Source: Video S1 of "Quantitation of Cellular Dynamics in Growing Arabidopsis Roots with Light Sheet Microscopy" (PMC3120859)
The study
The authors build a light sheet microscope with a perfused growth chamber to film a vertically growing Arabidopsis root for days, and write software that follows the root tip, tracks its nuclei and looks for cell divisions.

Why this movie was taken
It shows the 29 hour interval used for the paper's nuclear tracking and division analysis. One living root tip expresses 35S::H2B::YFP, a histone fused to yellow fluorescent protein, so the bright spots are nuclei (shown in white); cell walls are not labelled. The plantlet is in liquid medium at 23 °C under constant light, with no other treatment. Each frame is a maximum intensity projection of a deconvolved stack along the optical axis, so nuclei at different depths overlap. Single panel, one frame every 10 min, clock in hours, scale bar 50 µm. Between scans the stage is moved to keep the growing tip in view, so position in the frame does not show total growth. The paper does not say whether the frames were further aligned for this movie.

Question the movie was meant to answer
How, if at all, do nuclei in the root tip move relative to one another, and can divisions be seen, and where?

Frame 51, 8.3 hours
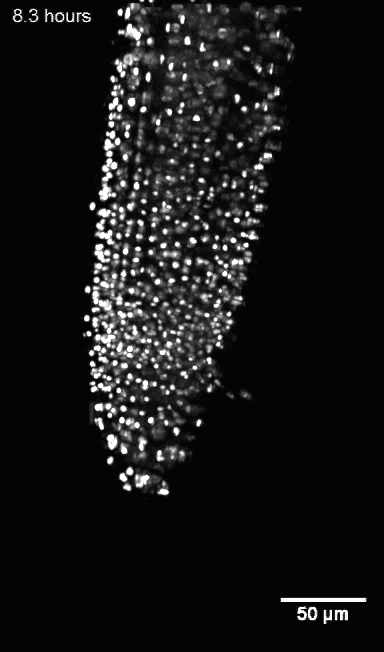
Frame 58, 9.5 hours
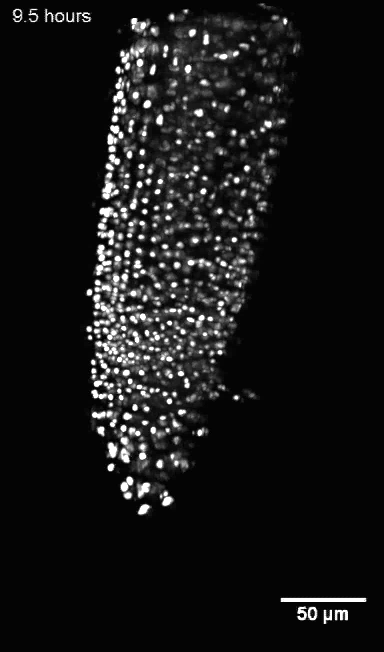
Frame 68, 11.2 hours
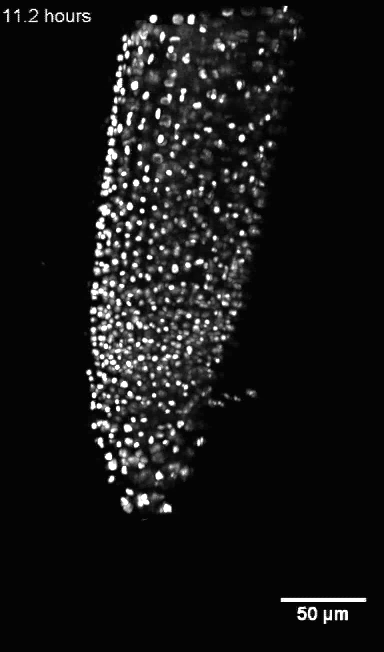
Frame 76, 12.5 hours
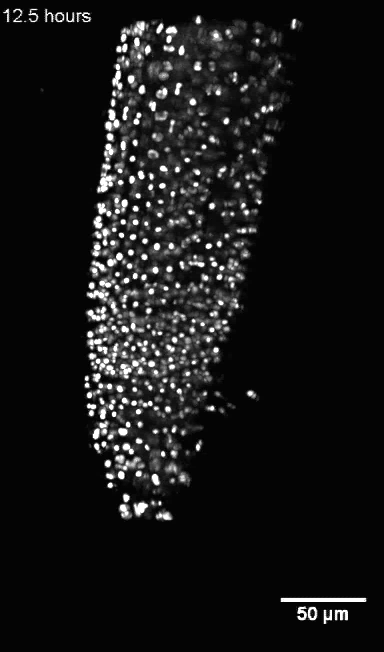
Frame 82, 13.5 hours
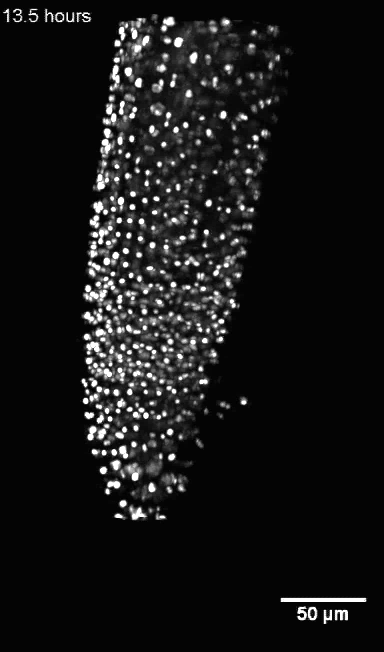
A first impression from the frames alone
An overlooked passing speck suggests faster tip advance at 10-12.5 hours than at the start. Seen: a faint speck, surest from 10.8 hours, travels smoothly shootward past the root and is near the top of the field at 12.5 hours, while the tip holds almost the same place in view. Read by eye against the scale bar, it moves roughly 75-90 µm per hour. The early shed cells moved about 48 µm per hour. Inference: if the speck is at rest in the chamber, it serves as a second growth gauge, and the tip advanced faster when meristem extension was 3-4% per hour than when it was under 1%. The summary had only the early gauge and concluded that passing speed and meristem extension do not go together. A faster rate would also strengthen the case that the flap was tethered. Medium flow could equally produce a steady drift.

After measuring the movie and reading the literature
A passing speck gauges root speed, early cells don't
One tiny speck drifts steadily past the growing root at about 85 µm per hour and is probably lodged on something fixed, but the shed cells used as the earlier gauge roll, speed up and once jump backwards, so comparing the two does not show that the root sped up.

As the root grows, the stage follows its tip, so anything at rest in the chamber should appear to travel shootward at the speed of tip advance. The first reader proposed that a dim speck does this, and that it shows faster growth at 10-12.5 h than at the start. The deciding test, the stage log, is not available, and there is no second movie.

The speck is real: one speck, present in 19 of 19 frames from 60 to 78. It moves 82.5 µm/h in the frame, or 85 µm/h relative to the tip. Two fainter ones move at nearly the same rate for 4-5 frames.

Is it at rest? Evidence against comes first: it was absent in frame 59, appeared inside the field at 60, and jumped sideways once. After that its path scatters only 0.27 µm sideways, whereas a free particle of its apparent size should wander about 16 µm between scans (calculated). So it is held by something from about 10 h on, probably wall or gel (inference). A gel sliding with the root is not excluded. If it is fixed, the tip advanced at about 1.4 µm/min, ordinary for this paper's 1-3 µm/min and for Arabidopsis.

The comparison with the start fails. The early shed cells do average 48 µm/h, but they are not at rest. Their cluster climbs from 18 to 71 µm/h over 1.7 h, then in one scan moves 12 px towards the tip and turns 19° as a body while the root stays registered (visible). Seven of ten nuclei fit that move, against three for any forward move and at most five in 100 random layouts. Outer cells outrun inner ones in 15 of 20 steps, as if the root rolled the clump along (inference). At 1.3-1.7 h outer cells reach 75-86 µm/h, like the later speck, while in-view extension is about 0.6 %/h. A slower start is therefore neither shown nor excluded, and passing speed is not tied to meristem extension.

Any such link would be weak: at 9-10.5 h the visible tip contributes about 7 µm/h of an 85 µm/h advance. The rest must come from tissue above the field, as kinematic work finds.

The paper does not mention the speck. Fig 1D already shows tip speed changing several-fold within hours in a root not named as this one, and Fig 3B shows slow early extension. Verdict: a sound observation, a plausible but ordinary growth rate, and an unsupported speed contrast.

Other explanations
1. Speck held in mucilage or gel that is dragged or slides, about 22%; then 85 µm/h is only a lower or biased limit. For: the early cluster behaves like this, and the speck did move at 60-61. Against: it is well off the flank, its path is smooth afterwards, and fainter specks keep pace. 
2. Steady medium flow carrying a free speck, about 10%. For: perfusion enters at the bottom and leaves at the top, the speck's direction. Against: track far too straight for a free particle. 
3. Unrelated specks, hot pixels or compression, under 3%: 19 of 19 consecutive frames, whereas one-frame specks (frames 23 and 87) do not recur. The two faint specks alone could be compression-limited. 
4. The tip really grew slower at first: about 50%, open. For: cluster mean 48 against 85, low late readings (36-47, frames 14-23), Fig 1D starts low. Against: gauge invalid; 66-71 µm/h, outer cells up to 86, at 1.3-2 h; Fig 1D is not named as this root.

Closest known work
Nearest: PMC3120859 (opened), Fig 1D: tip speed varying several-fold within hours, measured by stage tracking in a root not named as this one. PMC5498147 (opened, passages): TipTracker roots grow 50-250 µm/h and change rate with day and night; same quantity from stage coordinates, no speck gauge. PMC10671601 (opened, passages): wild-type Arabidopsis elongates about 0.1 mm/h with peak expansion 0.35 mm from the tip, so most advance arises above this field. PMC10983651 (opened, passages): oscillating tip movement of maize roots in hydroponics; different species and measure. PMC9245187 (not opened): root cap cell detachment, only a lead. Left as new: only a single reading of about 85 µm/h for this root at 10-13 h, and the finding that the early cells are a bad gauge.

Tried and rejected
Root rotation search returned 0° everywhere and also 0° for an imposed 1.5° turn, so it is blind and not used; the speck's curved x path may include uncorrected rotation of the view. Band-wise phase correlation failed on blank blocks, replaced by direct correlation search. Single-cell linking broke at frames 11-12, which exposed the jump; replaced by a rigid fit with a random-layout control. The jump is not a splice: frame difference 6.87 against median 6.61, tip step under 0.6 px. Matching Fig 1D to the speck's steps was dropped: root not identified, plot low resolution. Literature searches: no returned title or opening describes a passing speck used as a growth gauge.

